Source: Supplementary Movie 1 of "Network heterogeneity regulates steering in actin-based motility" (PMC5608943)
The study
The authors print micropatterns on PEG-coated glass, coat them with the nucleation-promoting factor GST-pWA, and add purified proteins, with no cells, to assemble branched actin networks. They combine filming with a mathematical model to ask what sets the rate and direction of network growth.

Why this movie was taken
It compares two nucleation geometries with capping protein (CP) present. Left panel, "Dot + CP": a sub-micron spot (under 1 µm²). Right panel, "Bar + CP": a 3 × 15 µm bar. Magenta arrows appear to mark the patterned nucleation sites. The grey signal is fluorescent actin (Alexa-568). Per the matching figure, the mix is 6 µM actin monomers, 18 µM profilin, 120 nM Arp2/3 complex and 25 nM CP. No clock or scale bar is printed, the frame interval is not stated, and the two panels may differ in magnification and contrast.

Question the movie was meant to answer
How does the actin network that forms from each pattern grow over time, and does its shape or growth rate depend on the geometry of the nucleation site?

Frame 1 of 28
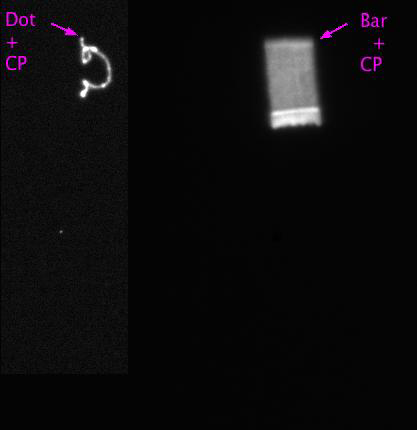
This is lamellipodium-style actin assembly rebuilt without cells. Surface-bound GST-pWA activates the Arp2/3 complex, which starts new filaments as branches on existing ones. Profilin-actin then lengthens their barbed ends until capping protein stops them. Because branching occurs only at the coated pattern, new network should be inserted there, pushing older network outward, so the far end is the oldest material. In other work, capping keeps filaments short and such networks dense and cohesive. The experiment asks whether a sub-micron dot and a 15 µm-long bar, given the same proteins, build networks of different shape or at different speeds.

Both networks are already well under way. The dot has extruded a thin tail that coils near its origin and bends into a wide arc, so its growth direction has not stayed straight; a tail this narrow probably bends easily or is steered by small imbalances in assembly. The bar has produced a nearly straight sheet about as wide as the pattern is long, suggesting fairly even growth along it. The actin-rich band and ragged distal edge are probably the first-built network, denser or folded over, while the slightly brighter strip at the arrow fits the assembly zone. One frame cannot give either rate.

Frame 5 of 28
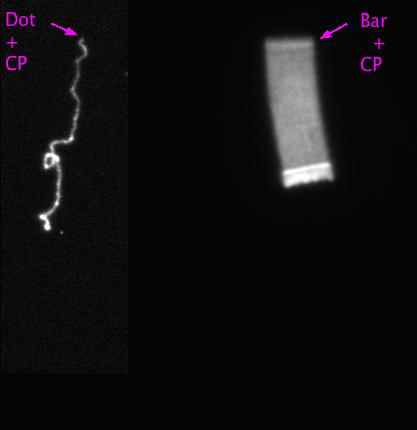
Both networks lengthen by inserting new actin at the nucleation pattern, as earlier proposed. The bar's dense distal band keeps its width and ragged edge while moving outward in nearly equal steps, and the dot's coil is carried away as a recognisable loop. Between these marks and the patterns, newly built network fills the gap.

The bar's sheet now curves gently and its distal band tilts, so one side has lengthened slightly more. A small assembly imbalance along the pattern could do this, with Arp2/3 branches and entangled filaments keeping the sheet coherent, since the listed mix contains no cross-linker.

The dot's tail straightens as its old arc opens, then buckles into kinks near the dot. Its tip travel is therefore partly unfolding, not pure growth. Thin network probably bends under drag, flow or brief contacts while assembly keeps pushing. Even along its contour, the dot added roughly twice the bar's length on screen, but possible magnification differences prevent a rate comparison. The newer tail is dimmer, suggesting less actin per length or partial defocus.

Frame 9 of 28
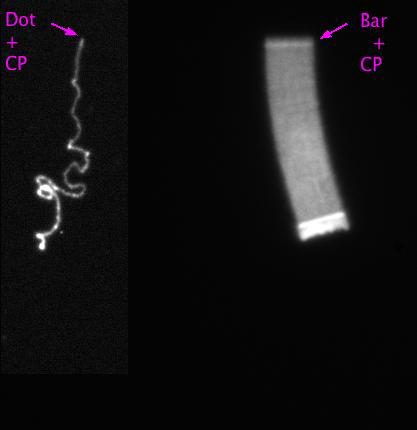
Both patterns keep inserting network, but the dot's output now goes mostly into buckling. Its tip and old loop move outward at first, then nearly stall, while new tail continues to emerge. The middle section consequently folds into tight bends, and a kink formed near the dot is carried outward largely intact. The older tail is probably held by drag or surface contact, so assembly compresses the flexible tail behind it. This favours resistance over uniform flow, and tip position now clearly underestimates growth.

The bar instead transmits its growth along the sheet: the dense band advances in nearly equal steps and the sheet keeps its width. Bending increases smoothly to the same side, while the curve already built in the oldest part of the sheet hardly changes. New curvature is therefore being added close to the pattern, consistent with a small, persistent assembly imbalance, although an external load could contribute. The wide, branched sheet probably resists in-plane buckling better.

Along its contour, the dot again adds over twice the bar's on-screen length, hinting at faster growth if magnifications match. Neither network visibly disassembles.

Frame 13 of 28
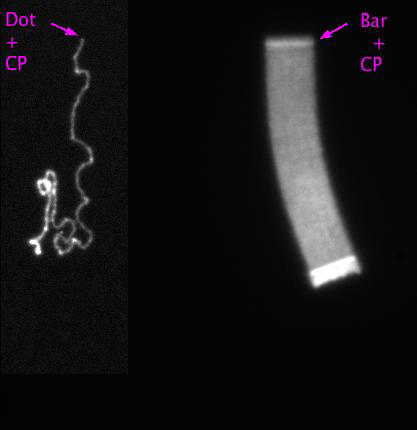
Assembly at the dot now pushes its folded middle section outward past an almost stationary old end. The tip and old loop barely move, but the strand between loop and folds is drawn into a hairpin beside the older tail. Resistance is therefore probably local, such as sticking or friction at the oldest part, rather than uniform drag. Near the dot, the tail alternates between nearly straight and sharply kinked, suggesting repeated buckling as compression builds and releases. A kink present at the start travels outward and marks about three times the bar's new length on screen, still uncalibrated.

The bar's sheet advances steadily and its bend deepens to the same side, with no buckling, consistent with a persistent imbalance in assembly. The sheet's newer part is slightly dimmer, and its brighter middle moves outward with the material. New network may thus contain less actin, perhaps because Arp2/3 or monomer is depleted near the pattern, although uneven illumination could contribute.

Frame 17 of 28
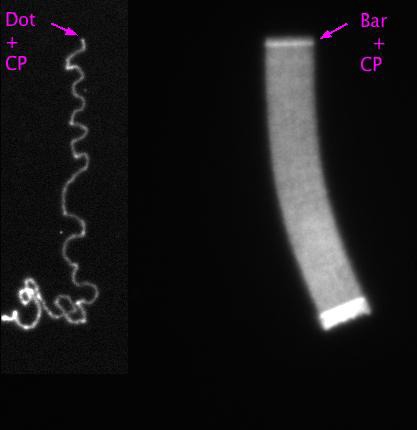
Assembly at the dot now drives nearly the whole tail outward, including the old loop and tip that had stalled. The loop travels further than the tip, so the tail between them bows into a wide U as the hairpin opens. Since the old end moves again without visibly tearing, friction or a weak contact fits better than the firm sticking suggested earlier.

Close to the dot, new tail folds into a series of fairly regular bends that then move outward largely intact. This probably reflects buckling under load, with spacing set by the tail's stiffness and the resistance around it. A kink carried from the previous frame has gained roughly two and a half times the bar's new length behind it, measured along the folds and still uncalibrated.

The bar's sheet keeps its width and advances without buckling, but each frame now adds on average about a fifth less than at the start, so assembly is slowing if frames are evenly spaced. Its distal tilt changes only slightly, so any assembly imbalance now is small. The brighter middle travels with the network while the part near the pattern stays dimmer, favouring a real density difference over fixed uneven illumination.

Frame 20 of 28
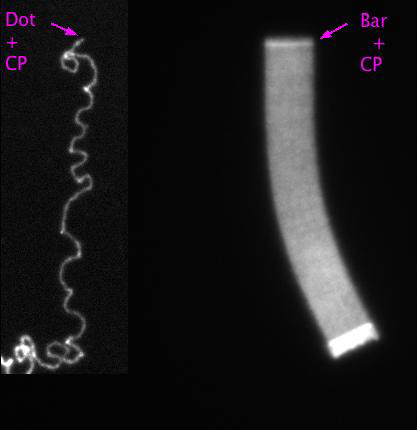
Assembly at the dot continues, but the direction of the emerging tail swings through much of a circle, laying down a new coil. The tail first bows sideways, then bulges back past its origin, and finally crosses itself as a small loop beside the dot. A sub-micron base probably gives little resistance to pivoting, so compression from the older tail can turn it; uneven assembly around the dot could also steer it. This suggests how the coil present at the start may have formed.

The older folds travel outward largely intact, and the old loop moves furthest as its end of the tail leaves view, so total length can no longer be followed. A mid-tail kink meets a small bright speck, present since the first frame, and stops there while neighbouring folds keep moving, probably a local snag. A kink near the dot has gained two to three times the bar's new length behind it, still uncalibrated.

The bar's sheet keeps its width but now adds about 30% less per frame than at the start. Its newest part emerges almost straight, suggesting nearly even assembly along the bar. The oldest part keeps the curve it already had, but younger network bends further after leaving the pattern, and this carries the distal tilt a few degrees further. Part of the curve is thus retained from earlier growth and part is passive bending, probably under drag.

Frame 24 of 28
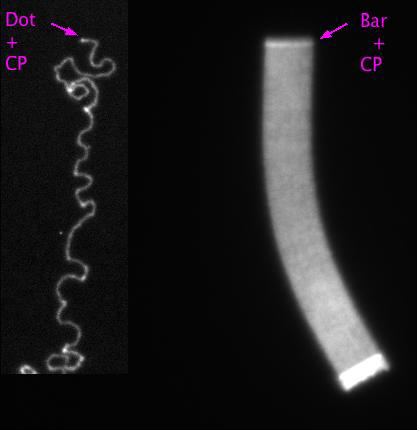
Assembly at the dot continues, but nearly all the new length is stored as folds beside its origin. The emerging tail swings from one side of the dot to the other, and its new slack becomes a broad loop that overlaps the coil laid down earlier. Measured along the contour, the dot adds roughly four times the bar's new length on screen, still uncalibrated, yet the coil and nearest kink move outward only modestly. The far folds move even less and tighten, so the tail is being compressed along its length.

The sharp mid-tail kink slips off the actin-bright speck, which stays behind, and the tail there jumps outward and relaxes into a smooth curve. Because the speck was in place before the tail reached it, it is not a fragment shed by this tail; it is probably a particle stuck to the surface that had snagged the tail. This supports local, reversible friction.

The bar's sheet keeps its width without buckling, though each frame now adds about a third less than at the start. Its newest part remains almost straight and the distal tilt increases only slightly, so any assembly imbalance along the pattern is still small.

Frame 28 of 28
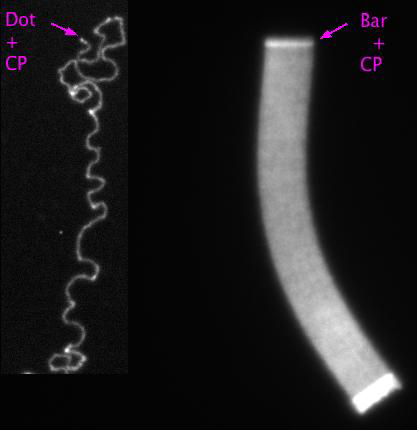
Assembly at the dot still runs fast, but almost none of the new tail moves the old network outward. The emerging tail first bulges back past its origin, then swings aside as the next segment emerges forward and crosses earlier loops. It adds roughly four times or more the bar's new length on screen, uncalibrated and uncertain where strands overlap. The far folds hardly advance; instead, the middle of the tail shifts sideways with its folds intact, away from the fixed bright speck. Compression therefore probably also bows the whole tail.

The bar's sheet keeps its width and is still growing, but each frame now adds about 40% less than at the start. Its newest part leans away from the side toward which the distal end points, and the sheet bows. Faster assembly on one side alone should rotate the distal band back, yet its tilt increases by several degrees. The oldest part of the sheet still holds its early curve, so the extra bend lies in younger network that keeps bending after it leaves the pattern, probably passively under drag.

Geometry clearly affects shape; if magnifications match, the dot's faster lengthening would fit less local monomer depletion.

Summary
GST-pWA activates Arp2/3 at each pattern, so new branched actin should be inserted there, with capping protein limiting filament length. Older network moves outward in both panels. Only frame numbers are available.

From frames 1 to 28, the bar extrudes a coherent sheet of constant width. If that width equals the 15 µm pattern, the sheet grows from about 27 to 120 µm, pattern included. Lengthening per frame falls by at least 40%. Uneven frame spacing is an unlikely cause: in a companion movie of capped networks on bars with an even 2 min clock, growth also falls by roughly half within an hour. The sheet curves progressively. Its oldest part keeps its early curve, while younger network keeps bending after it emerges; by frame 28 the newest part leans the other way. The bright distal band is carried along throughout. In related work, such networks lift off the pattern, meet the chamber top and bend over (PMC6417862), so the band is probably the first-built network.

The dot extrudes a thin tail that folds by frame 9, forms regular bends by frame 17 and piles coils beside its origin from frame 20. Its contour growth does not slow, while compression, friction and pivoting at the base probably decide where the length goes. Neither network visibly disassembles.

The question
Partly answered. With CP, shape clearly depends on geometry: the dot makes a flexible, buckling tail, whereas the bar makes a wide, smoothly bending sheet (frames 9, 17 and 28). In the companion movie without CP, both patterns make radiating asters, so the compact tail and sheet depend on capping. Rate also appears to differ. Along its contour, the dot adds about twice the bar's on-screen length early and about four times late. The rising ratio comes mainly from the bar slowing, which needs no shared magnification. Absolute speeds cannot be compared without the dot's scale and both frame intervals. Local monomer depletion, reported for related networks (PMC6417862), could explain a slower bar, but this movie does not test it.

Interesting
1. The bar slows throughout, while its assembly strip first dims (frames 1 to 5) and then brightens (frames 17 to 28). The whole sheet also brightens by roughly 15 to 30% after it is built, so only part of the strip's late rise is its own, and the newest sheet gets little denser once this is allowed for. Depletion could slow growth; so could load from the lengthening sheet, since opposing force slows branched networks and makes them denser (PMC9328761). Denser nucleation alone is a poor explanation, because denser networks elongate faster in a nearly identical mix (PMC6417862). Confidence in slowing is high, in its cause low. Test: stir or replenish the solution, or cut the sheet near the bar, and see which restores speed.

2. Dot-tail kinks travel outward largely intact (frames 17 to 28), and the oldest part of the bar's sheet keeps its bend to within about a degree (frames 4 to 28). Both networks may grow in a bent state or yield permanently rather than bend elastically. Retention is clear; the mechanism is uncertain, because continued compression could also hold the folds. Test: sever the tail or sheet with a laser near the pattern and see whether bends relax, at several CP concentrations.

3. The tail catches on a bright speck at frames 19 to 21 and slips free at frame 22. The speck is already there in frame 1, before the tail arrives, so it is not a fragment shed by this tail. Surface defects may therefore steer growth; I am fairly confident of the snag. Test: place sparse adhesive beads or improve passivation, then compare buckling.

